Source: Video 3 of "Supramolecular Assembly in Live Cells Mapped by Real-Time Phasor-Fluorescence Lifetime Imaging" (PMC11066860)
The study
The authors made a small fluorescent peptide, 1·TAT, carrying a TAT sequence meant to bring it into cells by endocytosis. It is designed so that hydrogen peroxide made by the cell converts it into a form able to self-assemble. They ask what the peptide does in living cultured cells and how the cells respond.

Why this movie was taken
It is a live confocal view of MDA-MB-231 human metastatic breast cancer cells treated with 1·TAT (the text mentions 25 and 50 µM; which one was used here is not stated). Single panel: grey is the transmitted-light image; green is taken to be fluorescence of the naphthalene diimide (NDI) dye built into the peptide, wherever it is, inside or outside cells. Green intensity alone does not tell free from assembled peptide. There is no separate marker for any organelle. The printed clock (h:min:s) runs from 0 to about 4 h 10 min, 101 frames, about 2.5 min apart. Scale bar 20 µm.

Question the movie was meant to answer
Where is the peptide signal over time, and does the appearance of the cells change?

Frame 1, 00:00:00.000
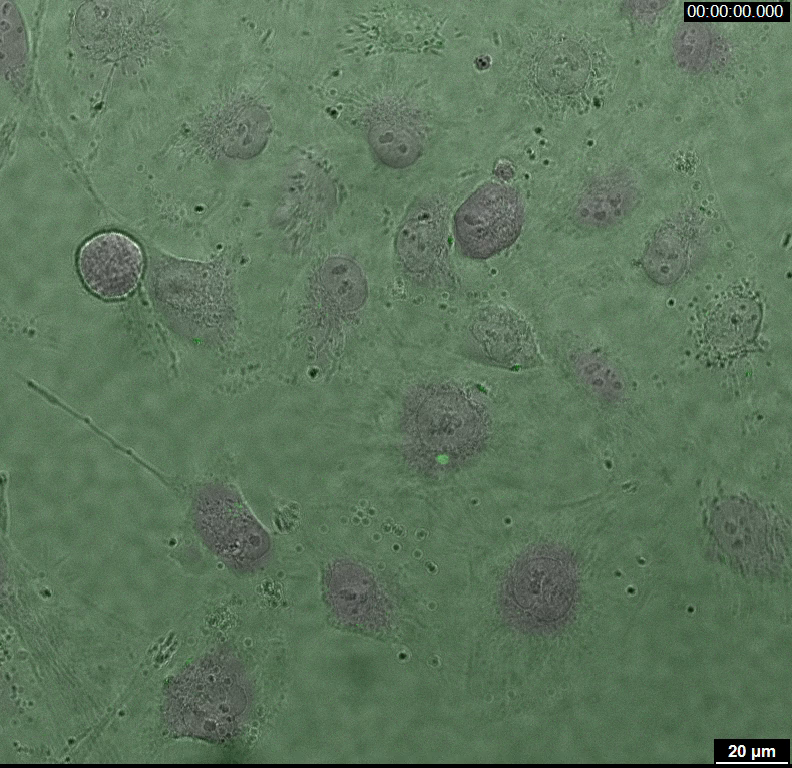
These MDA-MB-231 cells are sitting in dissolved peptide, and only about half of them still keep most of it out. NDI fluorescence fills the medium, while the darkest cell bodies, nuclei included, carry a quarter to a half of its signal, so their plasma membranes are probably intact. Other cells are paler, and two flat upper cells with scattered granules already match the medium, so leakage has probably begun in a few. Thin cells and spread margins also exclude signal less clearly, because the optical section there takes in medium. A few bright puncta lie at cell edges, and one larger spot overlies the cytoplasm beside a nucleus. These could be peptide clusters stuck to the surface or early endosomes, and one plane cannot separate the two.

The cationic TAT sequence typically binds anionic surface proteoglycans and is carried in by endocytosis, into vesicles that mature toward lysosomes. Cancer cells often make abundant hydrogen peroxide, which here should convert the peptide into its assembling form. The experiment asks whether signal builds up inside, where it goes, and whether the cells tolerate it.

Many cells look viable: they are adherent, with smooth nuclear outlines, distinct nucleoli and granular, organelle-rich cytoplasm around the nucleus. One cell is already round, either in mitosis or detaching, and one extends a long beaded process, perhaps a retraction fibre. Later rounding must be judged against this baseline.

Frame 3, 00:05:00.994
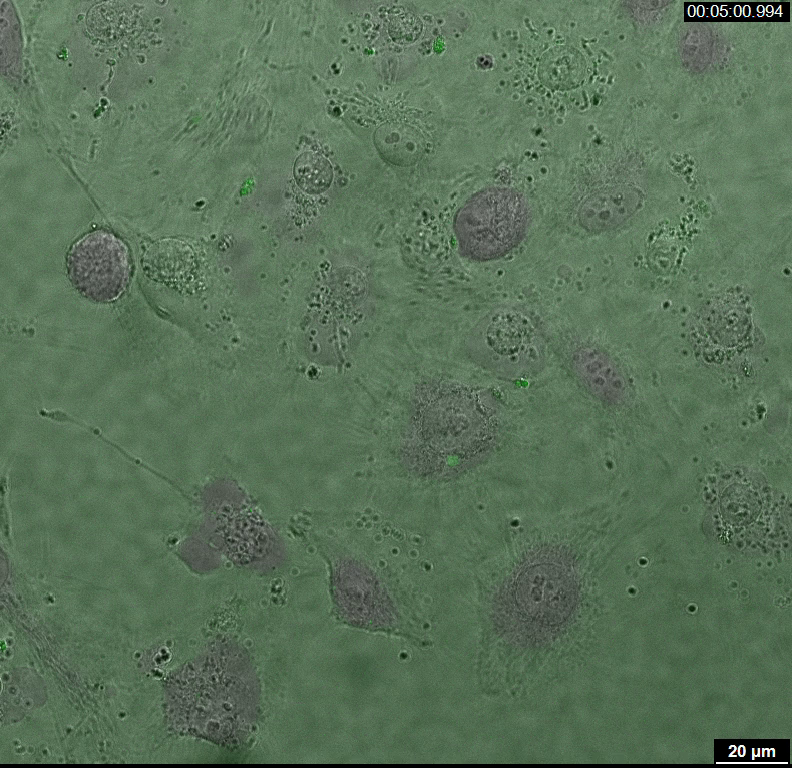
Many cells are losing their plasma membrane barrier within minutes, one by one. Cells that were dark silhouettes now approach or match the medium, nuclei included, so free 1·TAT is probably leaking in through a permeable membrane; endocytosis would leave mainly puncta. Near the centre, one cell still has threadlike organelles, probably mitochondria, at 2.5 min. By 5 min it has filled to about 70% of the medium's signal, and round granules replace the threads, as expected if ion and water entry swells and fragments them. One upper cell goes from half the medium's signal to parity while its nuclear outline and nucleoli stay intact, so leakage can precede nuclear collapse; others have shrunken, coarse nuclei.

The cell with the long process pushes out large smooth blebs that still exclude dye, so its membrane is detaching from the cortex but remains sealed. The round cell and several others also still exclude peptide.

Bright clusters grow beside a few cells, perhaps peptide bound to membrane or debris. Direct membrane toxicity of the peptide, damage triggered by its assembly inside cells, and light damage all remain possible causes.

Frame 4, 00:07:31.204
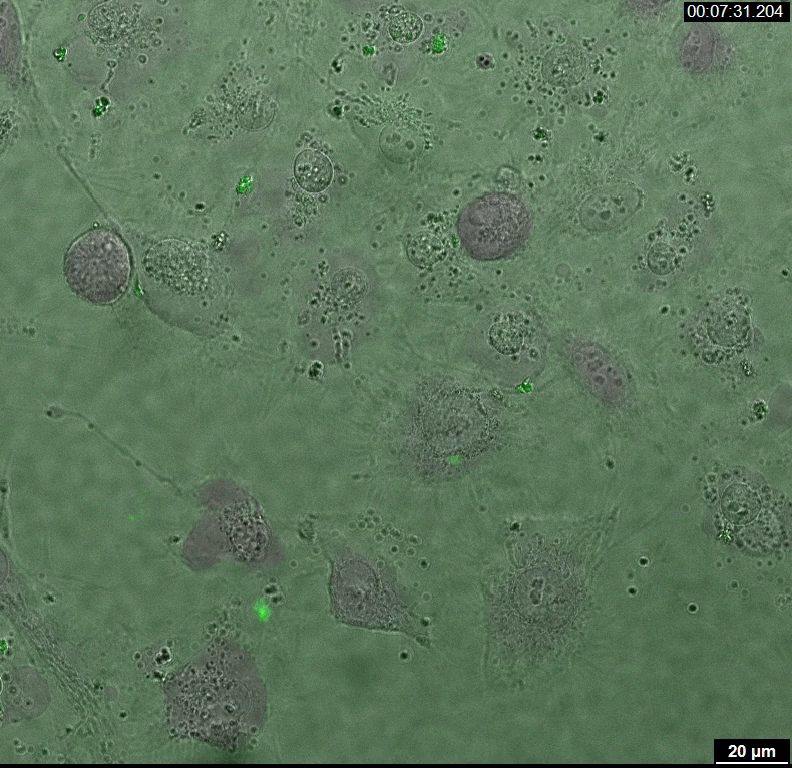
Membrane failure is spreading to cells that were still sealed. The large spread cell in the lower right, a clear silhouette at 5 min, doubles its internal signal to about two-thirds of the medium's in one 2.5 min step, across cytoplasm and nucleus alike, yet its nuclear outline and nucleoli persist. The central cell above it is at about the same level but has climbed there gradually since the start, so it is leaking more slowly. In an upper-left cell, streaky cytoplasm gives way to round granules around a sharply outlined nucleus, probably organelle swelling and fragmentation as ion balance fails.

Two rounded cells, the vacuolated lower-left cell and the blebbing cell still exclude peptide. The latter's separate blebs now look like one broad lobe, so its membrane remains sealed despite losing cortical support.

Several dark granule clusters around damaged cells have gained NDI signal, and a new bright patch appears beside debris. Cationic peptide probably binds anionic lipids or nucleic acids exposed there; assembly is possible but untested. The central cell's cytoplasmic spot has barely changed, so endocytic accumulation is not evident.

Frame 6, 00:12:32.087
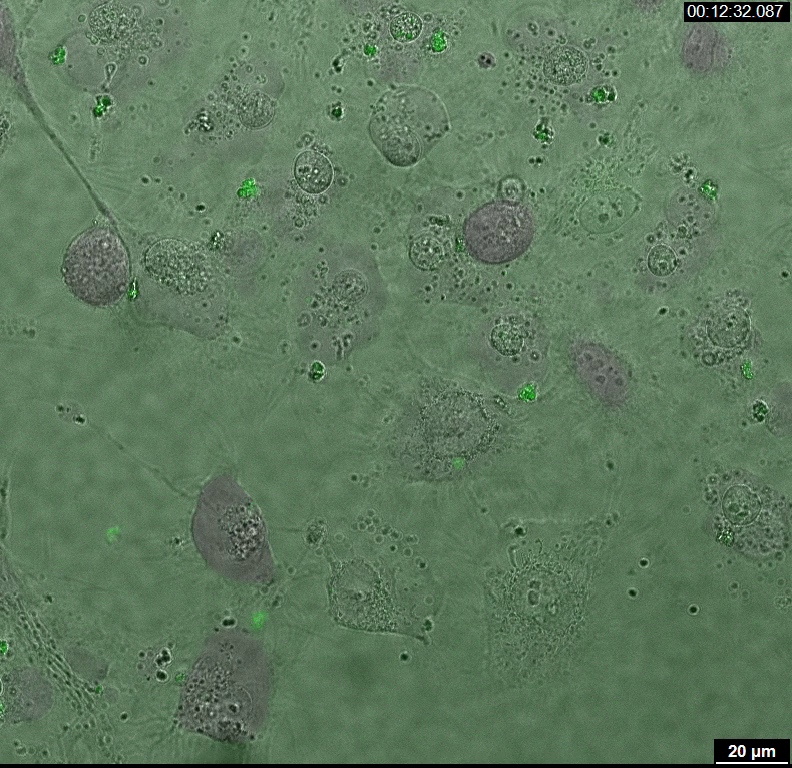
Peptide entry is now followed by ballooning as cells lose control of their volume. An upper cell that had filled to the medium's level by 5 min balloons within one 2.5 min interval, leaving its nucleus at one side. Probably salt and water enter while large proteins stay trapped, so the membrane swells off its cortex. The swollen cell now holds less NDI signal than the medium, about 80% of it, which suggests that water enters faster than peptide and dilutes it; a thicker cell filling more of the optical section could add to this.

The angular lower-central cell, still mostly sealed at 7.5 min, pales at 10 min and nearly matches the medium by 12.5 min. Its cytoplasm turns coarsely granular and a faint lobe spreads beside it, while the nuclear outline remains. This gradual filling suggests leakage through small or few pores rather than abrupt rupture. Fainter domes expand around other damaged cells. The former blebbing cell's lobes have merged into a smooth outline that still excludes peptide, as do both rounded cells.

In one leaky upper-right cell, threadlike cytoplasm now carries slightly more NDI signal than the medium, perhaps peptide binding internal membranes. Debris clusters also brighten further. The central cell's spot remains nearly unchanged.

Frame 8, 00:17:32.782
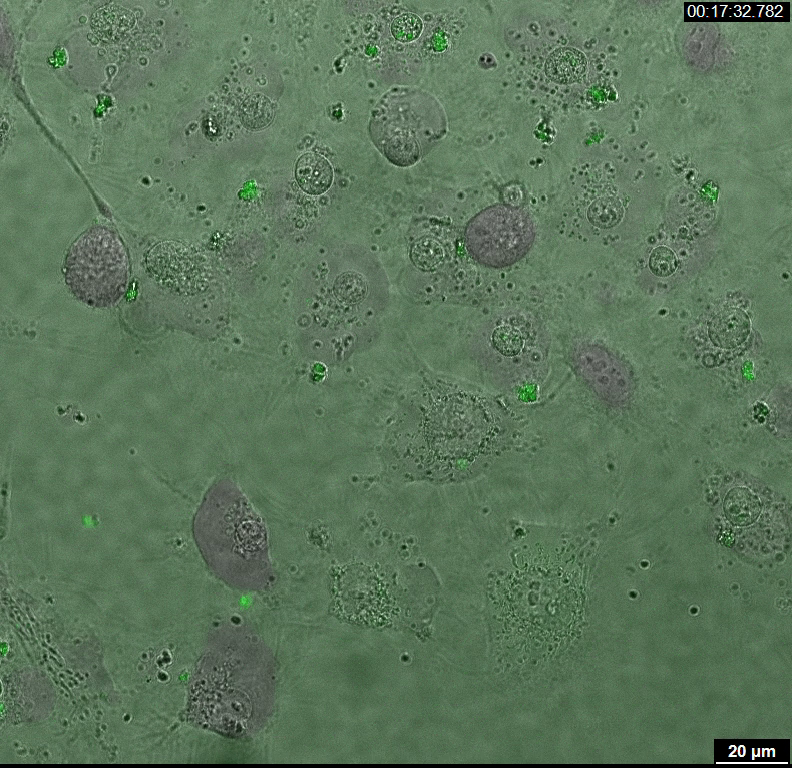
Leaky cells are now going on to nuclear and cytoplasmic collapse. The upper-right cell, which filled with peptide while keeping a broad, smooth nucleus, has that nucleus shrinking by 15 min and compact and sharply rimmed by 17.5 min, about two-thirds of its former width. Its threads break into scattered round granules. Calcium entry and loss of small solutes probably drive chromatin condensation, cytoskeletal breakdown and mitochondrial fragmentation; none is measured here. The threads' faint NDI signal largely disappears, so any peptide binding there did not build into a lasting deposit. The large lower-right cell now passes through the same phase: its coarsening threads and granules rise above the medium by 17.5 min while its nucleus is not yet condensed.

The angular lower-central cell loses its pointed tail and draws its granules around the nucleus while a side lobe balloons, suggesting that its adhesions and cortex are failing. The upper balloon's interior falls further, to about three-quarters of the medium's signal, consistent with continued water entry.

Both rounded cells, the oval cell right of centre and the two lower-left cells still exclude most peptide, so susceptibility varies. The formerly blebbing cell gathers its granules tightly, and the far part of its thin process disappears.

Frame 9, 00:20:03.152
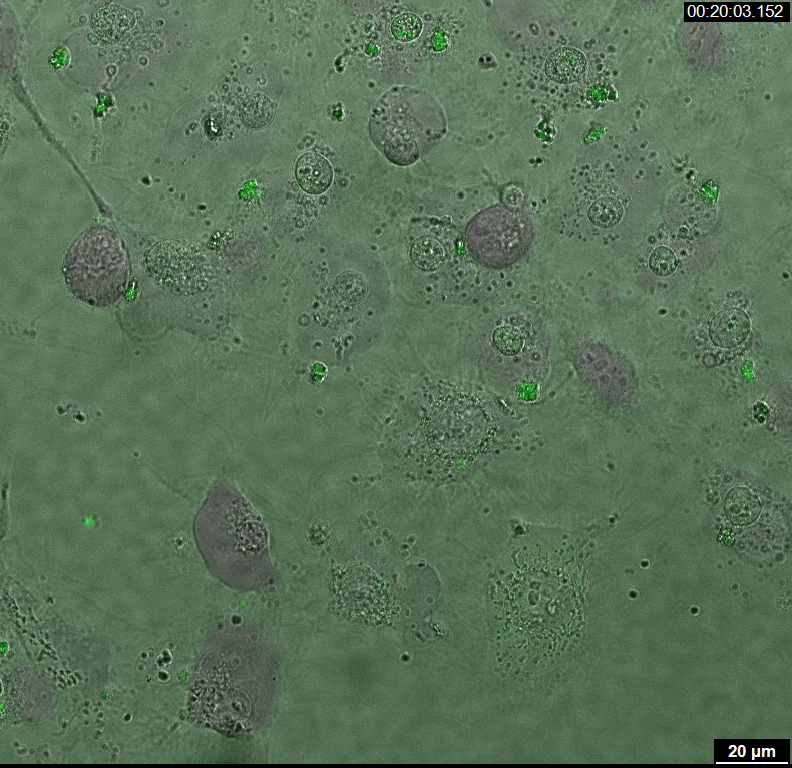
Damage now advances inside cells that have already leaked, while no sealed cell clearly fails in this interval. In the central cell, granules draw in around a more sharply rimmed nucleus. In the lower-central cell, they round up into a compact mass, while its side lobe persists. Cytoskeletal collapse is probably pulling swollen organelles inward. At the lower-left edge, aligned elongated organelles break into scattered clumps.

Several condensed nuclei of leaky cells hold spots of NDI signal above the medium, most clearly near the centre and at the top, and these persist from the previous frame. TAT is known to bind nucleic acids and accumulate in nucleoli, so free peptide is probably binding RNA or chromatin there; assembly cannot be told apart.

Both rounded cells, the oval cell and the two lower-left cells still exclude peptide. In the formerly blebbing cell, granules increasingly obscure the nucleus, so it is deteriorating behind a sealed membrane.

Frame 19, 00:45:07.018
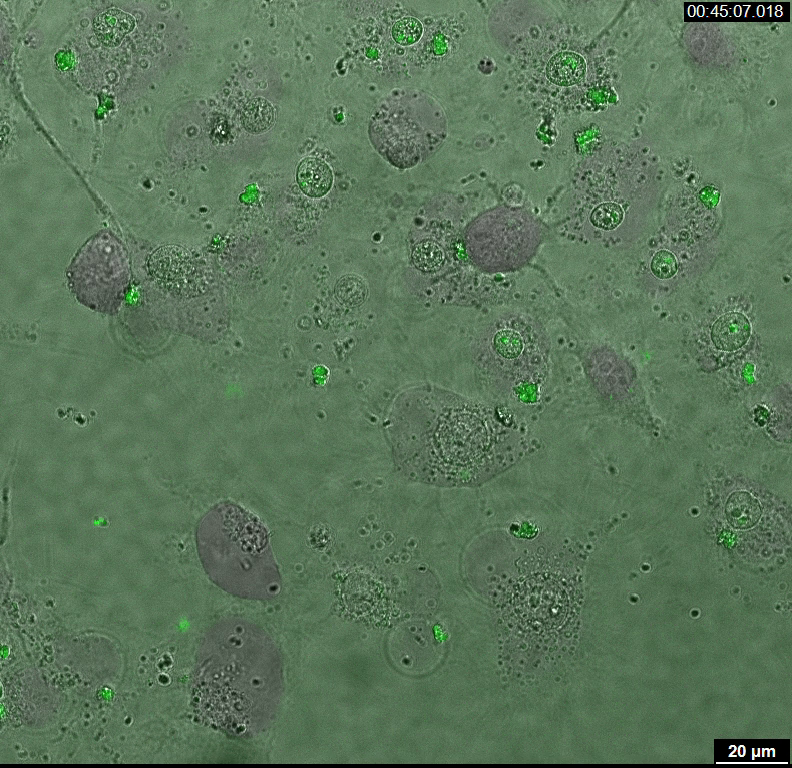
Leaky cells keep swelling, while some sealed cells actively reshape. In the central cell, membrane lifts from the granular core from about 27 min into a broad, smooth outline. The lower-central cell gains a second, spherical lobe by 22.5 min; the large lower-right cell's side lobe appears by about 32 min and enlarges more slowly. Trapped macromolecules probably still draw in water until membrane area or leakage limits expansion.

Several leaky cells now hold less free peptide than before: the upper balloon, which matched the medium at 7.5 min, falls to about 60% of it, and the lower-right cell to about 80%, losing its brief excess by 25 min. Their membranes probably let water through faster than peptide, through lesions that are small or partly resealed, although thicker cells also displace medium from the optical section.

More condensed nuclei gain NDI signal, especially in the upper-right cells, consistent with peptide retained on nucleic acids or nuclear proteins; whether it has assembled remains unknown. Debris clusters brighten too.

The rounded cell right of centre still excludes peptide, widens and, from about 32 min, sends out thin processes. A small NDI spot holds its place within its outline from about 25 min, a candidate endosome or surface cluster. The oval cell extends a tail. New outward growth suggests working actin and energy supply, so these cells are probably alive. The left rounded cell turns angular but stays sealed. The formerly blebbing cell also excludes peptide, though its granules remain packed to one side.

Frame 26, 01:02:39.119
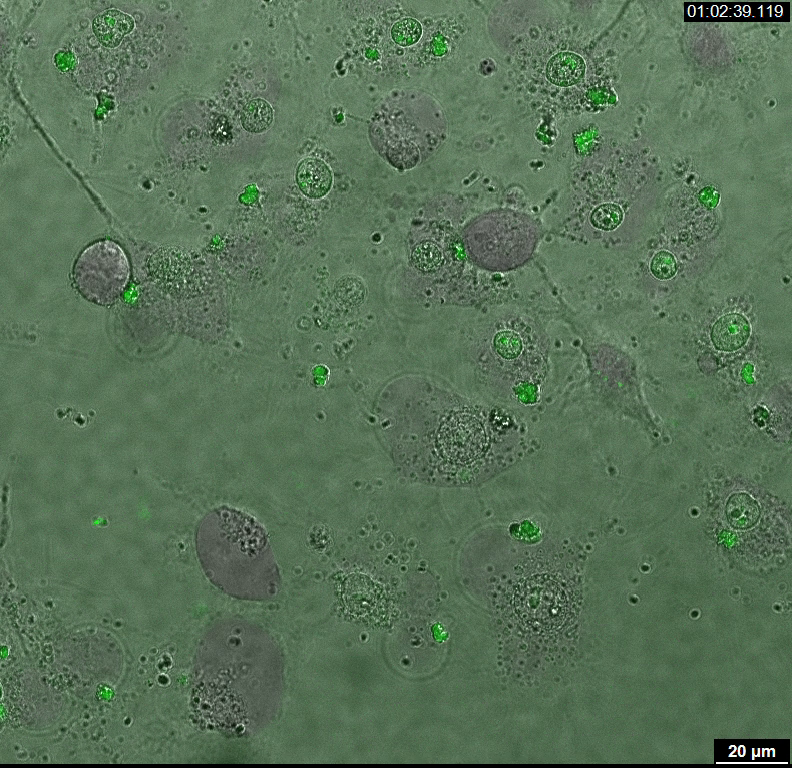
The surviving cells are diverging in shape while their membranes still hold. The oval cell right of centre flattens and becomes more elongated from about 55 min, with thin processes at both ends, and its neighbour's process lengthens toward it. Both probably still have working actin and adhesions. The oval cell's paler body probably reflects thinning rather than leakage, because it still excludes peptide. A few faint NDI specks now overlie it; they could be endosomes or surface clusters, and need to persist to count as uptake.

The left sealed cell does the opposite, giving up its angular shape over several frames to become a smooth, sharply edged sphere. Cortical contraction with loss of adhesion would explain this; mitotic rounding is possible, but no chromosomes are resolved.

Among leaky cells, an upper-left nucleus gains NDI signal and others fill more evenly, consistent with continued binding to nuclear contents. The upper-left and central cells' lobes expand slightly, so swelling has slowed but not stopped. The two lower-left cells remain sealed and nearly unchanged.

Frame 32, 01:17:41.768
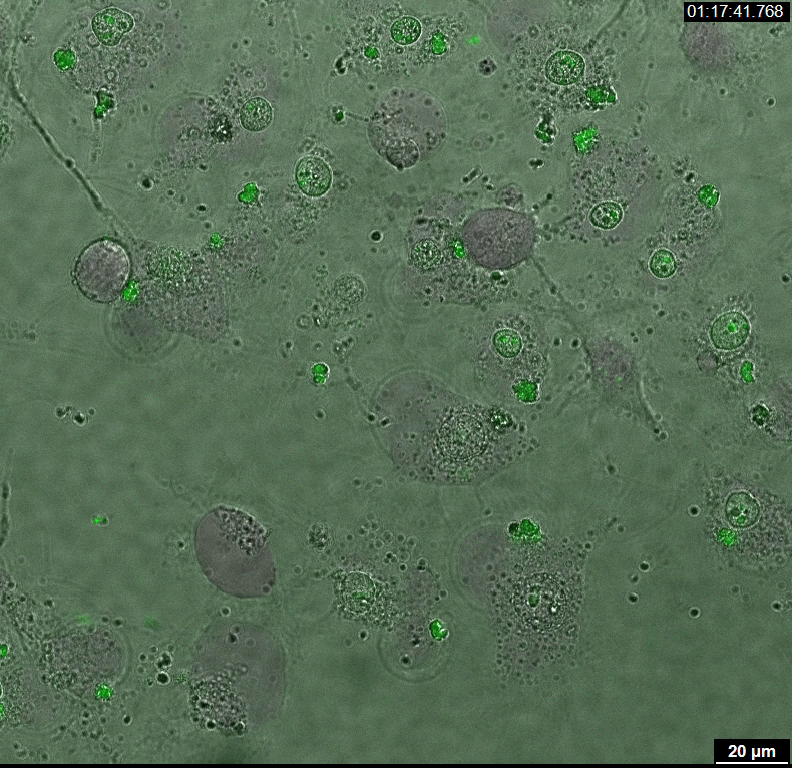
Membrane failure is still claiming cells more than an hour in. The lower of the two sealed lower-left cells, the vacuolated one, stays at about half the medium's signal until about 1 h 10 min, then pales over several frames to nearly two-thirds of it and is still filling. Its swollen outline and packed granules barely change, so 1·TAT is probably seeping through small lesions in an already distended membrane rather than entering through a rupture. This cell took over an hour to leak, against minutes for the first ones, so early exclusion marked delayed failure as well as resistance. Cumulative peptide or light damage could explain the delay. The medium and the debris dim together after about 1 h 05 min, probably from bleaching or a change in excitation, so cells are best judged against the medium beside them.

The neighbouring, formerly blebbing cell still excludes peptide, as do both rounded cells. The oval cell right of centre keeps its processes but pales slightly further; thinning is still possible, though slow leakage is now harder to dismiss. The NDI specks over it persist through this interval. In the central leaky cell the cytoplasmic spot present from the start is fading, so it is not accumulating peptide.

In the lower-central leaky cell, the nucleus gains some NDI signal, consistent with continued binding to its contents. The faint patches drifting through the medium are probably floating peptide clusters, not uptake.

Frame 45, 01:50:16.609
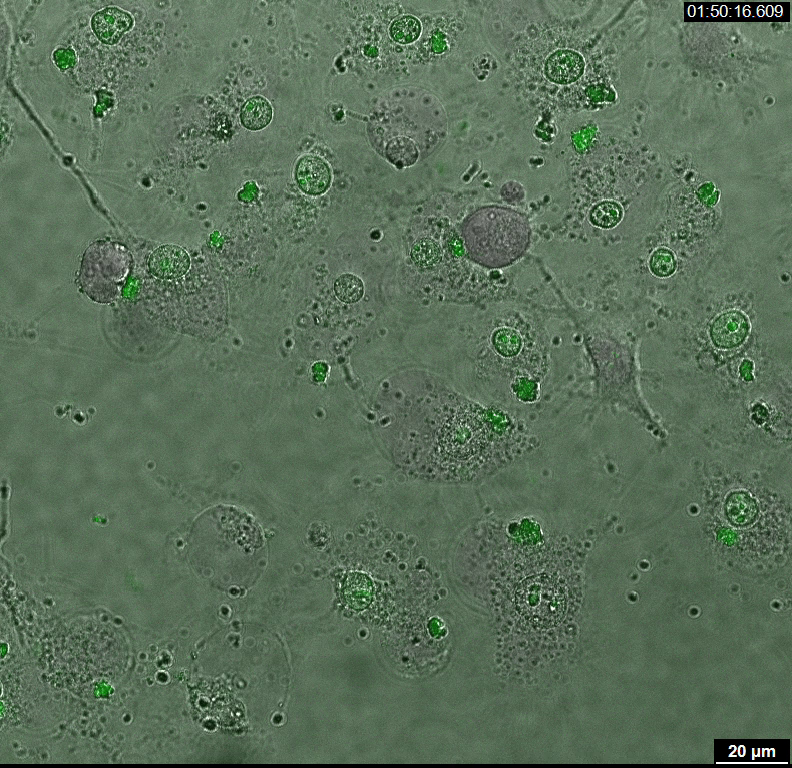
The formerly blebbing lower-left cell finally loses its barrier after outlasting its neighbour. It rounds up by about 1 h 27 min while still excluding 1·TAT, starts to pale at about 1 h 35 min, and nearly matches the medium by 1 h 50 min. Its thin outline and packed granules remain, so the membrane probably became permeable through pores or small tears without falling apart. The vacuolated neighbour finishes equilibrating at about 1 h 30 min, leaving a similar ghost.

The left sealed sphere becomes lobed and coarse from about 1 h 40 min but still excludes peptide. Renewed cortical contraction and blebbing suggest a dying cell, possibly apoptotic, and make mitotic rounding less likely. The elongated cell right of centre instead gains sharper, thicker edges while staying darker than the medium, favouring thinning over leakage as the cause of its earlier paling. NDI specks stay over its body throughout, which fits vesicles or firmly attached surface clusters better than passing debris.

In leaky cells, several nuclei sharpen and brighten, notably beside the left sphere, as does the granule cluster by the central nucleus, consistent with continued retention on exposed cell contents.

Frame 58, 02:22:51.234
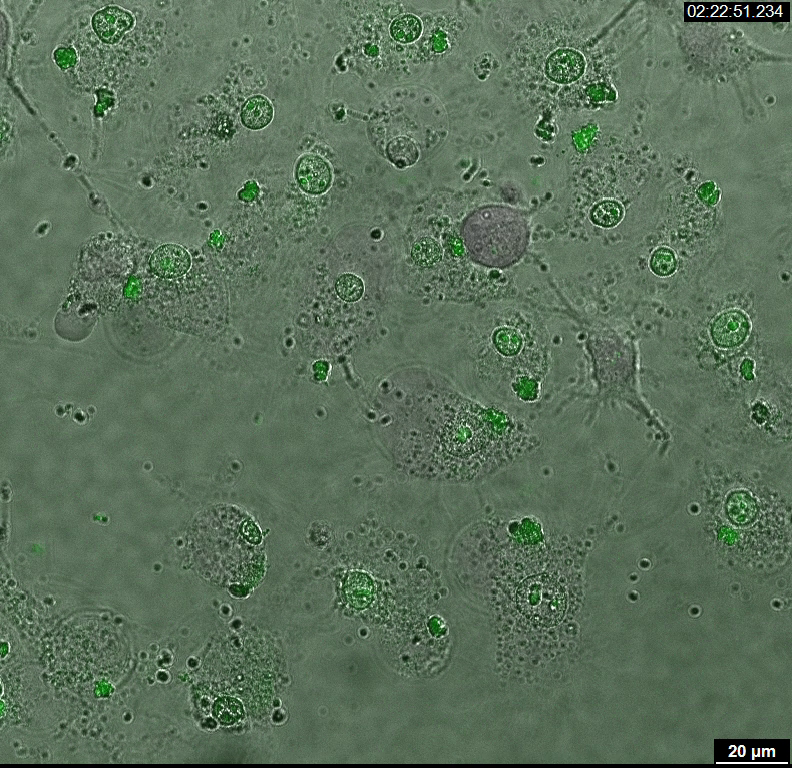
The left sealed cell loses its barrier abruptly. It stays lobed and excludes 1·TAT through about 2 h 15 min, then by 2 h 18 min has collapsed, its lower part coarse and at the medium's level, its upper part still darker; a smooth bleb swells beside it by 2 h 23 min. Rupture of a weakened membrane fits better than slow seepage. The long process running past this cell from the upper-left edge thins and beads first, by 2 h 13 min, while the cell beside it is still sealed, so its breakdown is a separate event.

The two lower-left ghosts now break down too. The vacuolated cell's balloon fills with scattered granules between about 2 h and 2 h 05 min, and its neighbour follows by about 2 h 13 min. Both interiors briefly dip to about three-quarters of the medium's signal as this starts, perhaps because material spreading from the core displaces peptide, and in both a sharply rimmed nucleus emerges carrying NDI signal. Their membranes or internal barriers probably failed further, letting peptide reach nuclear contents, so earlier leakage was only partial damage. The upper balloon, peptide-poor since it swelled, climbs back to about 90% of the medium by 2 h 23 min, so it too is leaking again.

The rounded cell right of centre still excludes peptide but holds an NDI spot within its outline from about 2 h. Its elongated neighbour, whose own specks persist, and an upper-right cell gain fine radiating processes, either filopodia or retraction fibres. Endocytic uptake remains unproven.

